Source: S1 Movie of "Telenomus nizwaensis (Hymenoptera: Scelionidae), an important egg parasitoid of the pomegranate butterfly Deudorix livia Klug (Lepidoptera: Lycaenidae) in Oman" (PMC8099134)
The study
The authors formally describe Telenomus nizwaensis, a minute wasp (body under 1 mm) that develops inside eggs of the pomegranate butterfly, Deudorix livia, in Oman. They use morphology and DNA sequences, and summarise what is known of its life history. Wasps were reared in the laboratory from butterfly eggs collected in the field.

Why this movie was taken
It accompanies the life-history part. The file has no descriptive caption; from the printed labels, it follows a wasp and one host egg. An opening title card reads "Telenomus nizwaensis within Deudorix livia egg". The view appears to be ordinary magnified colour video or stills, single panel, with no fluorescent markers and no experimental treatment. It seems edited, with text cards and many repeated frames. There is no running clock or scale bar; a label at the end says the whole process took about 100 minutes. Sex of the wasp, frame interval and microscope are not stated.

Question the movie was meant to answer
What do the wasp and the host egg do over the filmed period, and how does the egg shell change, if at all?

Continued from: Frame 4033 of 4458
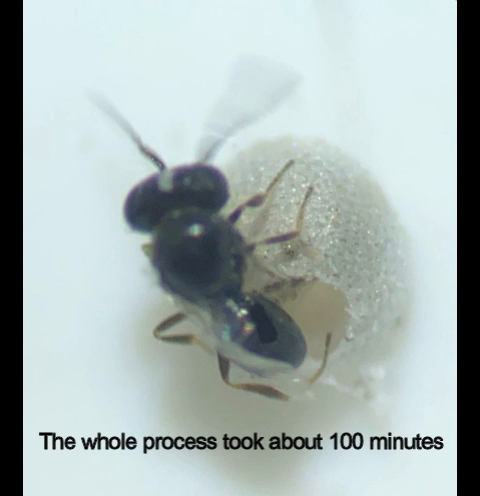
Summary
A *Telenomus* wasp uses a butterfly egg as larder, pupal chamber and finally a rigid wall to chew through. The title picture (frames 1–181) shows one dark, late-stage wasp nearly filling the egg. By frame 604 the chorion is already breached beside the probable micropyle. Through about frame 2485 the wasp repeatedly pierces the shell in small holes, then severs the bridges between them (one is seen breaking near frames 993–1017) and folds flaps outward, widening the exit to about two-fifths of the egg's width. Eye facets show at the hole by about frame 1873, so an adult head is working there. From 2489 to 2809 that head rocks back and forth at the rim with pale crumbs at its probable mouth. It bulges out by frame 2854, with further rim damage by 3079. Antennae, neck, legs and thorax follow by 3466. The abdomen comes free by about 3561, with extended wings folded over it, and the wasp walks off. Later views are stills that return to earlier stages, ending with the adult just free (4033). The label gives about 100 minutes in total; edits prevent timing individual steps.

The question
The movie answers this clearly for the sequence and partly for mechanism and timing. The wasp opens the chorion piecemeal, passes head, thorax and abdomen through one exit, and leaves as a winged adult (frames 604, 1342, 2485, 2854, 3466, 3574). The egg is passive: no caterpillar appears, and the shell neither splits along a seam nor collapses. Its lasting change is one ragged hole with outward flaps; a scrap covers the micropyle at 2854, but it looks intact later. The first puncture, clearly resolved bites, the cutting rate and the starting point of the 100 minutes are not shown. The title picture is a still, and only one egg is followed.

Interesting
First, the damage follows the chorion's texture: pinholes open and the bridges go later (frames 703–1342, 2215–2485). The pits' thin floors may guide cutting and save effort. I am fairly sure of the sequence, less of the cause. Electron microscopy of partly cut shells and close-up video of the mandibles would test it.

Second, the head rocks through the same two postures at least five times between frames 2566 and 2809, carrying crumbs from the rim into the opening and back, yet the hole barely grows. It may be a bite-and-withdraw cycle that trims finely, or turning to test the fit, since the head is about as wide as the finished hole is long. I am sure of the rocking, unsure of its purpose. Unedited high-magnification video of the mouthparts would separate these.

Third, the wings are already extended and folded over the abdomen as it slides out in unbroken footage (frames 3545–3561). They therefore probably expand inside the egg rather than after exit, although no view inside the shell shows it. I am fairly sure they are extended at exit. Dissecting wasps just before exit would show when that happens.

